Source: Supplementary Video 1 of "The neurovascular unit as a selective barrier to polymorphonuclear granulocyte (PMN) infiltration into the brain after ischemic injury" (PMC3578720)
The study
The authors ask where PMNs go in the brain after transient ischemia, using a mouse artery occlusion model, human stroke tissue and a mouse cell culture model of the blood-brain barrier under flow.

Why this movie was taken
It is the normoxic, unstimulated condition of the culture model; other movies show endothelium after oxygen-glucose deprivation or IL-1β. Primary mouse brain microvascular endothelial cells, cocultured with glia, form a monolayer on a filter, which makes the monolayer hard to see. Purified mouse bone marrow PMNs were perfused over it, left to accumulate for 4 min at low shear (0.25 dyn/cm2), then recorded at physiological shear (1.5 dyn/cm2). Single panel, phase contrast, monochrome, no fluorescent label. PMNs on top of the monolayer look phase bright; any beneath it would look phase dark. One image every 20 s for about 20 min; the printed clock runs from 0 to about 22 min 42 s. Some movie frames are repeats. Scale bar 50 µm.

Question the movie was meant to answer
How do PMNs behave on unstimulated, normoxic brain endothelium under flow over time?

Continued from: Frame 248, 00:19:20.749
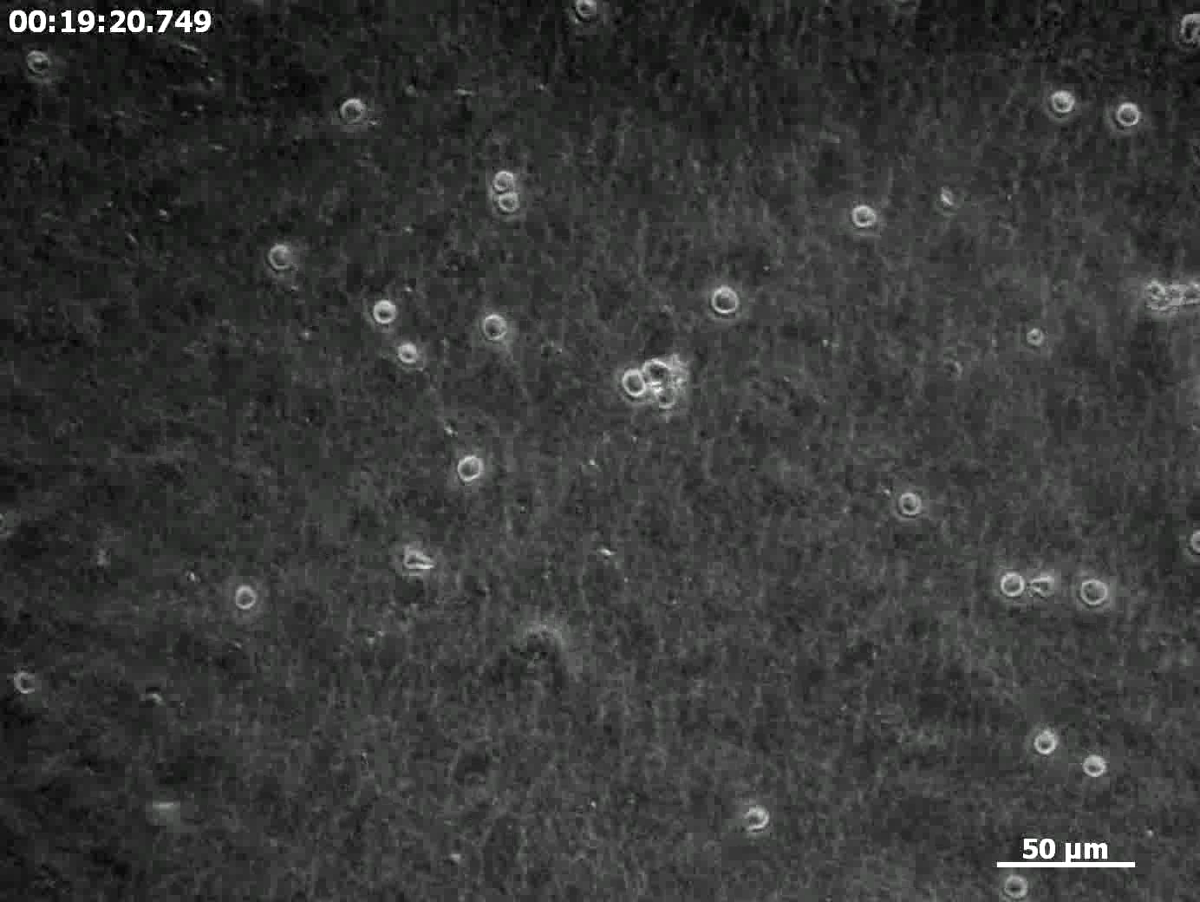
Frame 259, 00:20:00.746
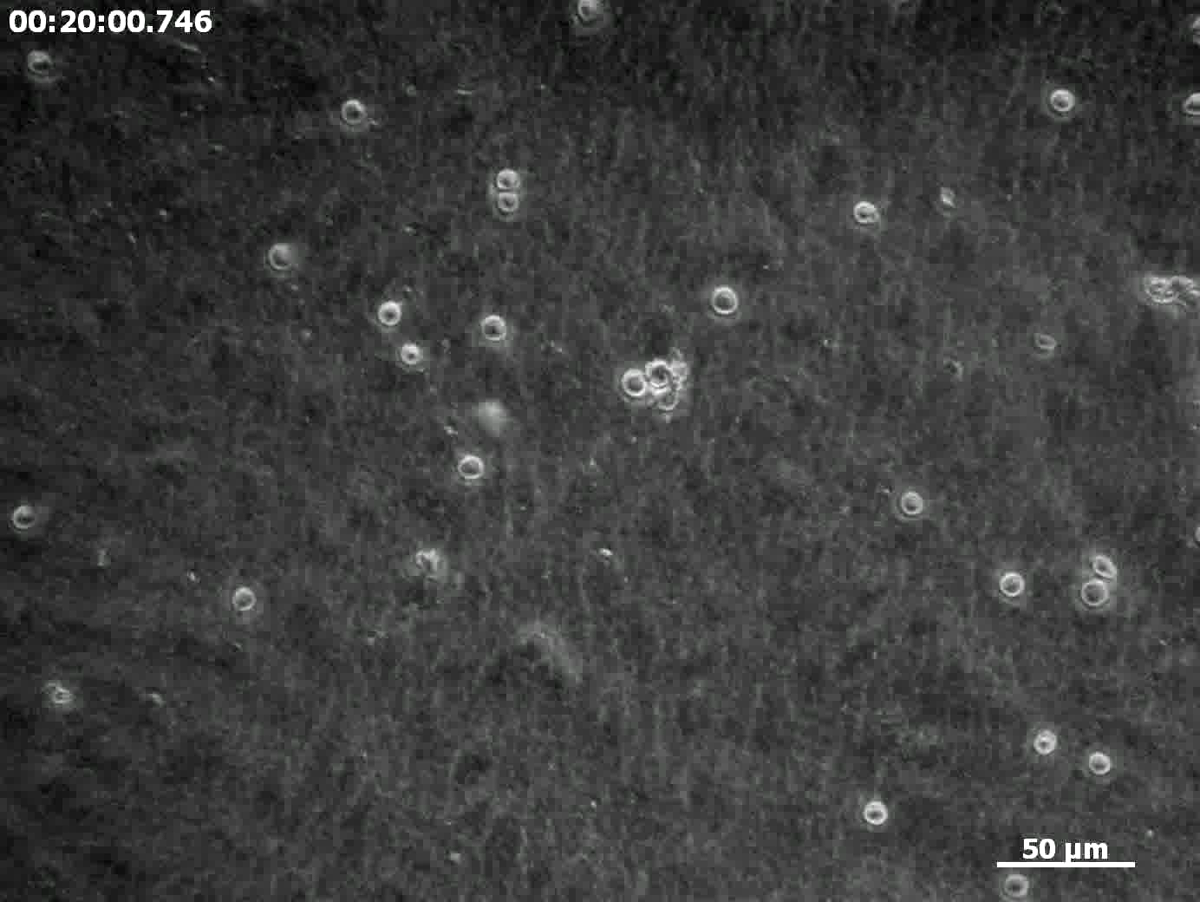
The neutrophils hold on better in these 40 s: no cell well inside the field clearly detaches and the count stays near 30, but several grips slip and catch again. Near the lower edge, one neutrophil moves nearly 40 µm in 20 s, then about 6 µm in the next 20 s, and rounds up, as if drag broke its bonds and integrins re-engaged downstream.

The tapered cell downstream leaves its fixed neighbour and lands about 20 µm on, flattened against the side of the next fixed cell, where it then reshapes. That step is fast for crawling, so its taper may have marked a strained rear attachment as much as polarised migration. Neutrophil–neutrophil contact may have helped stop it.

A ragged cell near the lower upstream edge advances about 15 µm, while the ragged one farther in moves only about 4 µm. The new blurred body upstream of the clump is probably an unattached cell in the flow. The hazy arc lengthens obliquely, with dark spots along its inner side, and has no bright neutrophil on it. A changing shape fits living neutrophils crawling under the endothelium better than fixed material on the filter.

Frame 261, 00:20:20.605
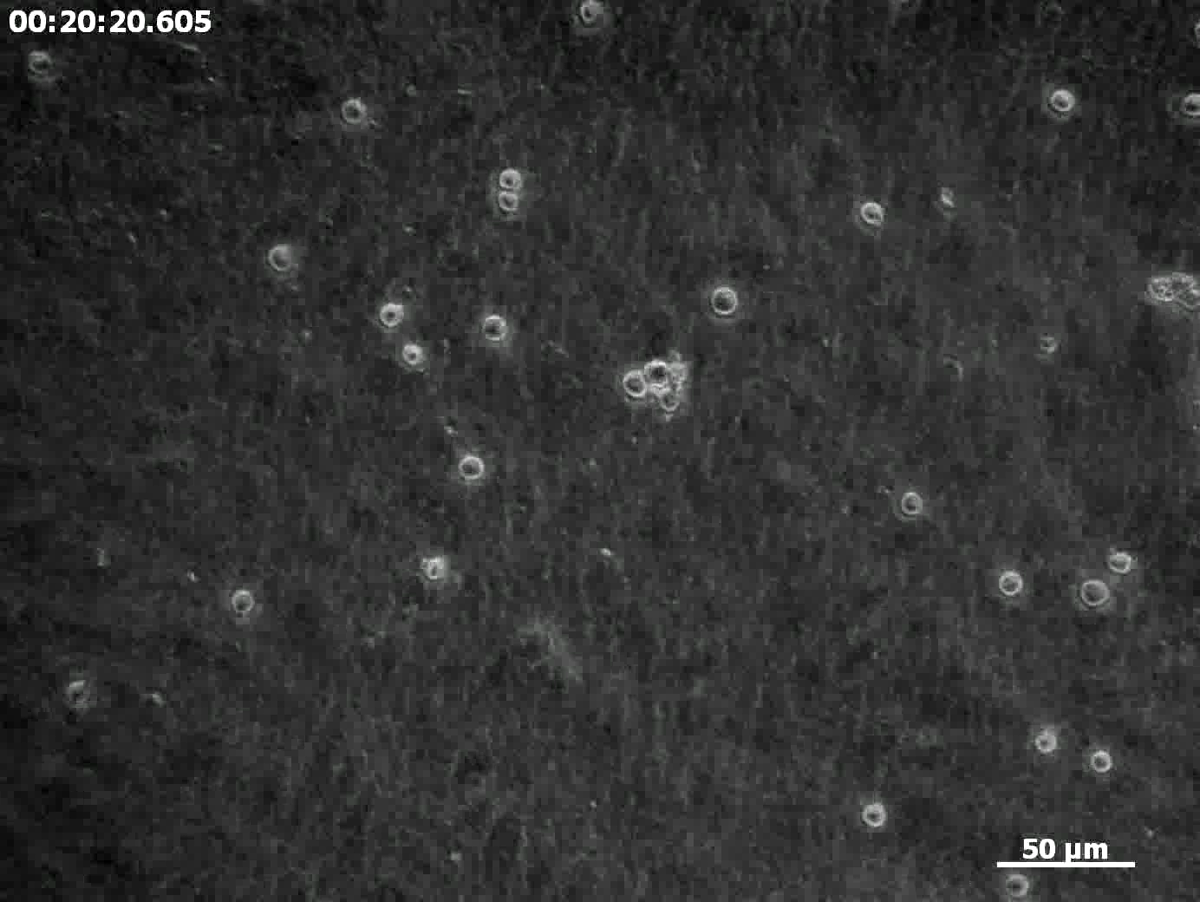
The neutrophils hold their grip through these 20 s: none is lost and the count stays near 30, so the remaining population is mostly well anchored. Most cells, including the evenly rimmed ones around the central clump, barely move.

A few still remodel and crawl. Downstream, the cell flattened against its fixed neighbour rounds up and pulls about 6 µm away, so that contact was brief and reversible. Its pace now fits crawling, with probable actomyosin contraction and release of its adhesions, although drag may help. The ragged cell near the lower upstream edge advances about 7 µm, while the ragged one farther in becomes more compact and brighter-rimmed as it moves only about 3 µm. That recovery argues for spreading and retraction on the luminal side, not crossing.

The blurred body upstream of the clump is gone, which supports an unattached cell carried by the flow. The hazy arc keeps its oblique shape with no bright neutrophil beside it; it looks fainter, but the whole field is dimmer in this image, so the probable cells beneath need not have changed.

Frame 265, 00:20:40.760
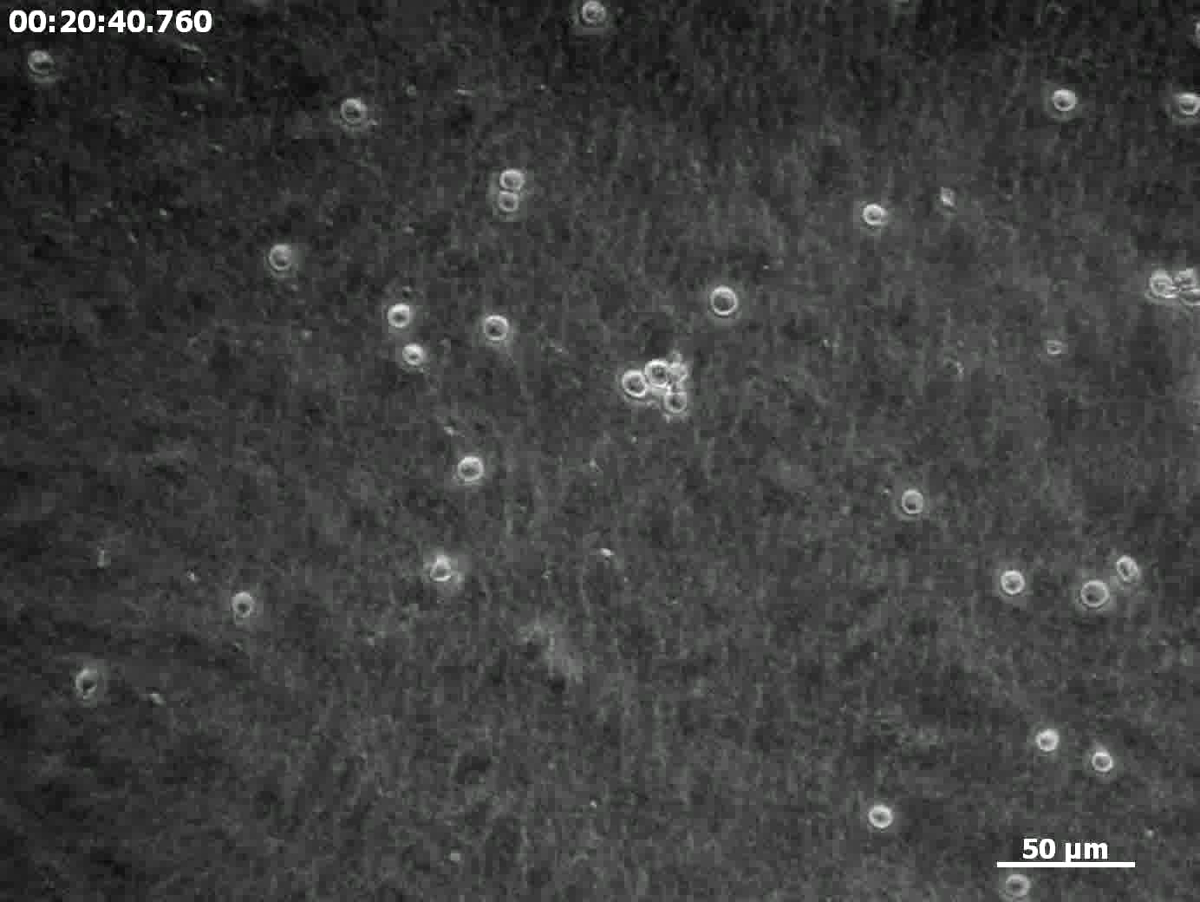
The neutrophils hold on through another 20 s with no losses, and the mobile ones reshape and crawl in short steps of about 3–5 µm, with none of the long slips seen earlier. The ragged cell near the lower upstream edge gathers into a compact body with a clearer rim and moves about 5 µm, roughly equally along and across the shared direction. The sideways part suggests its own actin-driven migration, since drag would push it downstream only. Its restored rim again fits spreading and retraction on the luminal side.

Downstream, the cell that had pulled away from its fixed neighbour lengthens and moves about 3 µm while staying roughly the same distance from it, so it is edging around rather than leaving. One member of the central clump changes from ragged to rounder and shifts about 2 µm, probably by contracting while its companions stay anchored.

The hazy arc persists without a bright neutrophil, and two dark spots now stand out, one within its curve and one at its far end. Two phase-dark bodies would fit the two neutrophils that shrank and vanished at this site, though they cannot be matched to individual cells.

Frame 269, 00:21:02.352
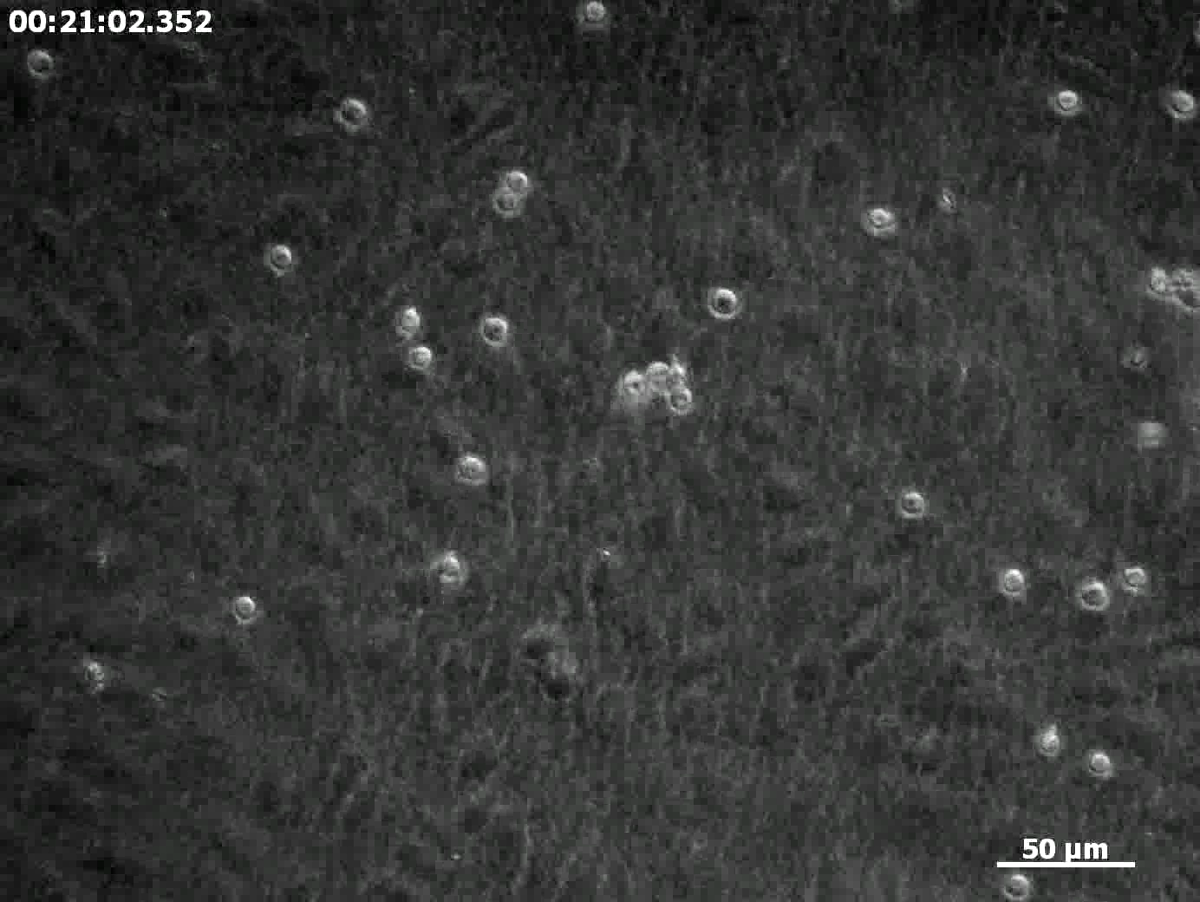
The remaining neutrophils mostly hold, but the lull in losses ends: an evenly rimmed, compact cell near the lower edge disappears without leaving a dark cell, so drag probably pulled it off. The blurred body newly visible near the downstream edge is probably another unattached cell in the flow, as it lies too far across the flow to be that one.

Crawling stays slow. Downstream, the neutrophil edging around its fixed neighbour moves about 5 µm and rounds up, still roughly the same distance away, which suggests guided migration or local adhesion. The cell near the lower upstream edge becomes ragged again and moves about 3 µm, partly along and partly across the shared direction, consistent with renewed actin protrusion.

The whole field changes focus, so altered rims and interiors are not new evidence of crossing. The two dark patches at the hazy arc sharpen with this change while the bright cells blur, which places them at a different depth. As they were already there at 20:40, the focus shift did not create them; neutrophils beneath the monolayer are the likeliest reading, although endothelial structure cannot be excluded.

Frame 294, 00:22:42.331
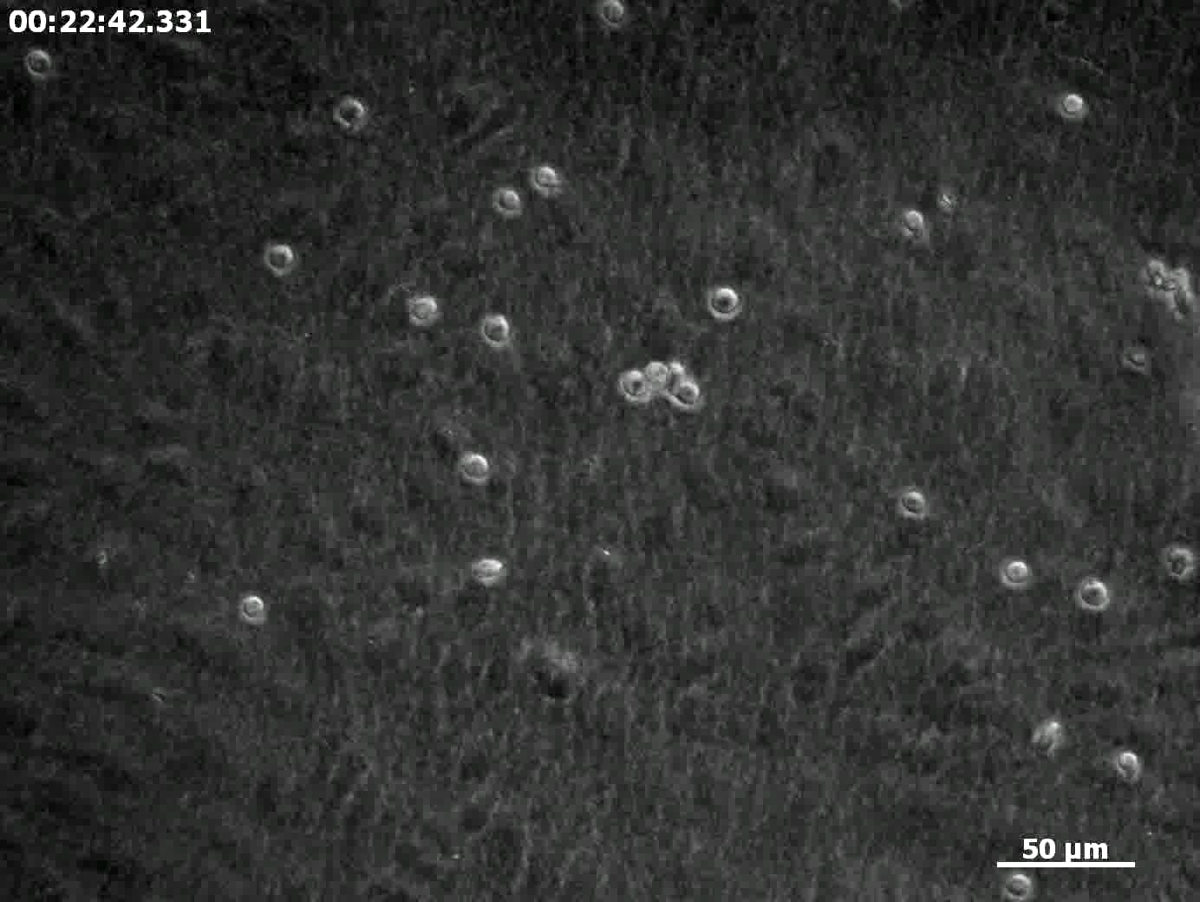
The remaining neutrophils keep crawling while weak grips still fail, and the movie ends with fewer than 30 of the original 80 or so. The ragged cell near the lower upstream edge is gone by 21:22, and a round cell upstream of the clump by 22:22. Neither leaves a dark cell, so detachment is likeliest. Blurred bodies come and go, as unattached cells in the flow would.

Downstream, the cell beside its fixed neighbour crawls about 16 µm away, drifting across the flow, so the neighbour was not holding it as I suggested. A doublet separates as one member advances about 11 µm and the other stays. Below it, another cell flattens, lengthens along the shared direction and moves about 15 µm. The evenly rimmed cells and the clump hold.

Below the clump, the dark patch at the arc's far end persists while the upper one fades, probably one or two neutrophils still under the endothelium. Overall, resting endothelium supports adhesion and crawling and most neutrophils leave with the flow, but at least one, perhaps two, probably crossed at a single site. Low selectin, ICAM-1 and chemokine signals would probably explain why crossing is so rare; ICAM-2, which resting endothelium carries (PMC10503216), may support the crawling.

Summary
Neutrophils attach to endothelium through integrins, crawl by actin-driven protrusion and rear contraction, and leave when drag exceeds their adhesion. No molecules are labelled here, so integrin–ICAM bonding is inferred from other vessels. At 0:00 about 80 phase-bright, mostly compact neutrophils lie on the resting brain endothelium. Through 2:00 nearly all resist physiological shear while many change shape and begin crawling. From 3:20 to 9:00 crawlers typically cover about 5–15 µm per minute and occasionally 30 µm, about nine in ten larger steps going one way, probably downstream. Others stay fixed, slip and catch again, or disappear, and the count falls to nearly 70.

Losses then outpace arrivals: mid-50s at 11:00, about 40 at 15:00, low 30s at 19:20 and fewer than 30 at 22:42. Most losses within the field are probably detachments, since cells vanish at full size and leave nothing dark, but some crawl out of view. Two differ: below the clump, at 12:20–12:40 and 16:40–17:00, neutrophils shrink in place and vanish at the same site, where a dark, hazy-edged patch appears, so they probably crossed. Short movements against the flow, clearest around 16:40–17:40, support active migration. Evenly rimmed cells and part of the central clump remain to the end.

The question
On unstimulated, normoxic brain endothelium, neutrophils adhere under flow, change shape and crawl on the luminal side, but most progressively leave; crossing is rare, with one probable case and a second less certain. Compare 0:00, 6:20, 15:00, 19:20 and 22:42 for falling numbers, and 12:00, 12:20, 12:40 and 13:00 for the probable crossing. It resembles, step by step, the crossings the authors mark in the IL-1β movie. The 20 s interval can hide fast detachment, and focus shifts alter rims. In the companion movies, counted the same way, numbers fall from about 95 to 55 after oxygen–glucose deprivation but stay near 80 after IL-1β, so cytokine stimulation goes with retention. These are single movies.

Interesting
About nine neutrophils hold nearly the same sites from 0:00 to 22:42, moving under about 8 µm, while crawlers pass. They may be strongly bound but unpolarised, or sit on ligand-rich patches. The persistence is fairly certain, the cause is not. Imaging LFA-1, Mac-1 and endothelial ICAM-1 live, then blocking each, would separate these.

Some cells jump 20–40 µm within one interval, then stop, for example near 14:40 and 19:40. Bonds may fail and re-form downstream, although a newcomer could replace a lost cell. I am moderately confident. Sparse fluorescent labelling, imaging several times per second and stepped shear would test it.

Both probable crossings occur within about 1–2 µm of each other, and the dark patch there changes shape and shows two dark bodies by 20:40. This could be an exit hotspot, as described on inflamed endothelium (PMC10503216), or a weak spot opened by the first cell. I am fairly confident of the first crossing, moderately of the second, and unsure about a third neutrophil lost beside the patch after 18:20. Labelled neutrophils and endothelial junctions, imaged as confocal z-stacks, would decide.

